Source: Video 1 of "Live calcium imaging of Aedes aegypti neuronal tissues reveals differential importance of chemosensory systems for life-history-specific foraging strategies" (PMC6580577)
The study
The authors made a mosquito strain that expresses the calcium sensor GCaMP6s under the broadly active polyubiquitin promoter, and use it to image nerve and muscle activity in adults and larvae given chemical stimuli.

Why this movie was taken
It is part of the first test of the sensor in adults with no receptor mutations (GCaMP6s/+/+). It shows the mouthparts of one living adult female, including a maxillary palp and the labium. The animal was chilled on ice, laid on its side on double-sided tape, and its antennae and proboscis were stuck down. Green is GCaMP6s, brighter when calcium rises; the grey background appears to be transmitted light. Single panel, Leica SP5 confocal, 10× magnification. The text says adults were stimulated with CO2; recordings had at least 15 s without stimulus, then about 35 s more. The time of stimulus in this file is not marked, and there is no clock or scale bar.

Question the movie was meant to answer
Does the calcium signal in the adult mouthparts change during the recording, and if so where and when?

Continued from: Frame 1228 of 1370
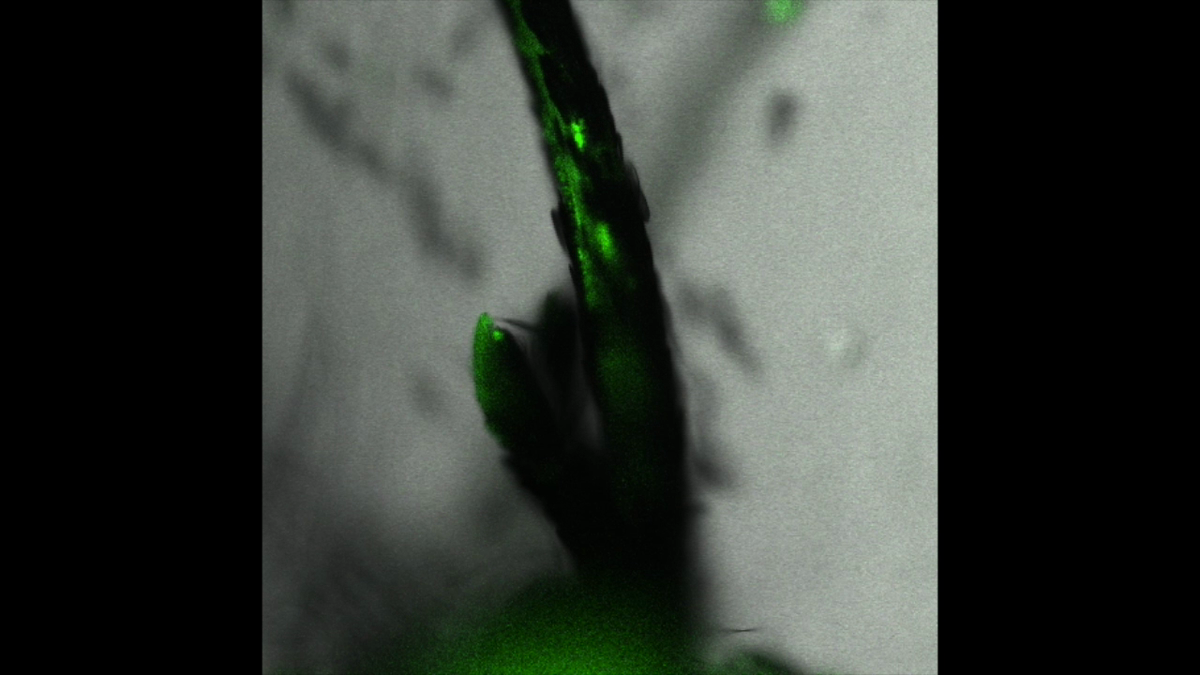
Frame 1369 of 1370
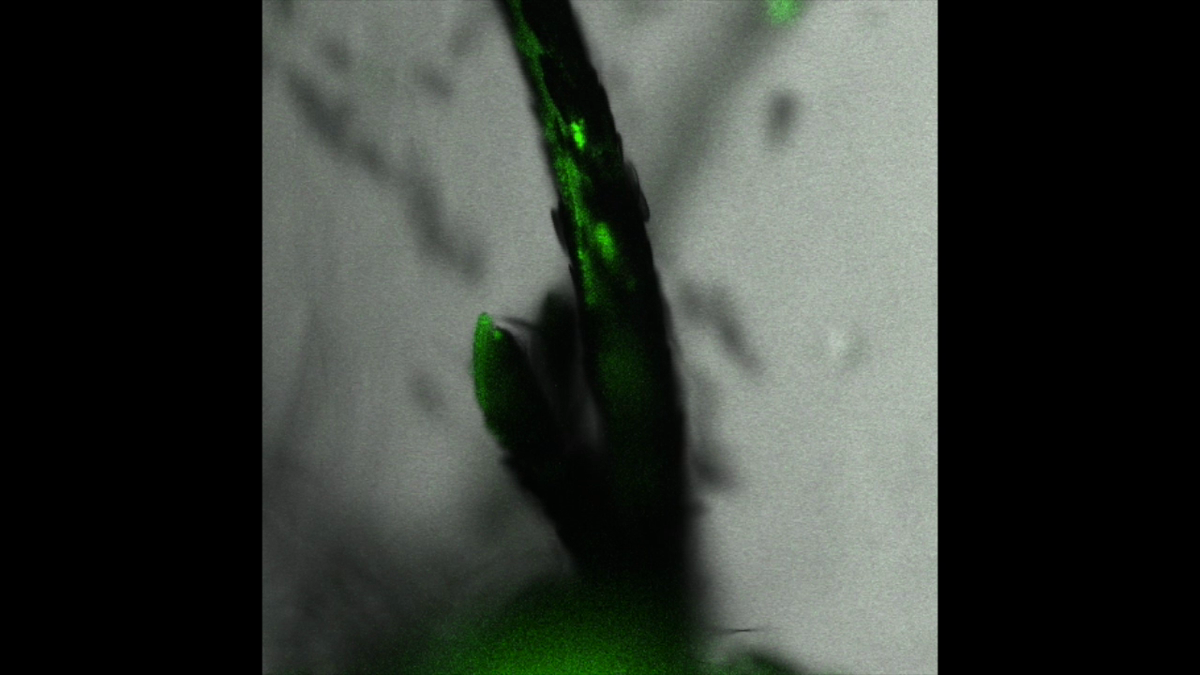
The small point behind the palp tip continues to lose GCaMP6s signal, with a brief partial recovery early on. It ends at about 1.6 times its resting level, so its change has not fully reversed, and the palp does not move sideways. The fade takes about 5 s if the file covers about 50 s evenly. Falling calcium in a neuron, small cluster or other cell could do this. The nearby bristle and palp outline show no matching change in sharpness, and the labial streak and spot stay level. The rest of the palp dims by only a few percent, so this is mainly a local event. Slow drift of a small cell through the focal plane could still mimic it.

Overall, the palp's and head's largest changes accompanied the mid-recording movements and largely followed posture and focus. The point's slow rise, plateau and partial fade, in tissue that was otherwise almost still, is the best candidate for a local calcium change, though not a proven one. With CO2 timing unmarked, this plane shows no broad, lasting palp activation, though weak responses could be missed.

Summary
The palp smells and the labium carries nerve, muscle and the piercing stylets. From other work, CO2 makes palp neurons spike, calcium enters, and GCaMP6s brightens. Because the sensor is broadly expressed, other cells contribute too. The file contains only 60 scanned images, each repeated about 23 times, so stillness within a repeat means nothing. Times assume it covers about 50 s evenly, or one image every 0.85 s.

From 0 to about 16 s, palp and labium held a steady resting signal. From about 17 to 21 s the mosquito moved from image to image, probably using neck or head muscles against a taped proboscis. The mouthparts tilted, the head pushed forward (about 20 s, caught in one image), the labium buckled, then straightened in the next image. The palp's total signal rose about 40% in two of these images, and the head's glow about 80% in the first. Cuticle sharpened with the palp, as refocusing predicts. Small settling movements followed, and by the end the labium was almost back in its starting place. A point behind the palp tip rose about threefold (about 33–40 s), held, then partly faded (about 44–50 s), without broad palp or labial activation.

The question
The movie answers this only partly. GCaMP6s signal does change, but no change is securely calcium. Changes in the palp's edge and tip, the head and the labial streak come with movement (frames 457–574). The palp looks textured in frame 478 and smooth again by 574, as posture changes. The best local candidate is the point behind the palp tip, on the labium side (rising frames 877–1111, fading from 1204). It is faintly visible from frame 1, and it rose and fell with constant size while the palp and bristle stayed almost still. Frames 1, 691 and 1369 show no lasting broad rise in the palp or labium. That absence is weak evidence: in other work, dark cuticle in wild-type females kept palp GCaMP6s responses to up to 1% CO2 small (PMC11917485). Without a marked stimulus, CO2 sensitivity cannot be judged.

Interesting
1. The struggle begins at about 17 s, near the earliest possible CO2 onset. It could be a reaction to CO2 or airflow, or spontaneous. Confidence in a stimulus link is low. The head's brightening could be tilt or calcium in muscle or brain. Repeated trials with logged CO2, air-only puffs and no puff would test the link, as would females lacking the CO2 receptor subunit Gr3.

2. The point behind the palp tip could be a neuron, small cluster or sensillum with slowly changing calcium, or sensor-rich tissue drifting through focus. I favour calcium, with low to moderate confidence. In the same study's antennal recording, points at antennal joints also brighten in place, up to about threefold, and fade over many seconds, with smaller rises early in that recording. Fast z-stacks, a calcium-insensitive red protein for ratio imaging, and neuron-specific GCaMP would separate these.

3. In the labium, a fine branch seems to join the lengthwise strand to the compact spot, persisting after buckling. It may be a nerve branch reaching a cell cluster, or slender muscle. The link is fairly likely, its identity uncertain. Neuronal antibody and phalloidin staining of the same region would identify it, and taste stimulation at the labial tip could test its function.

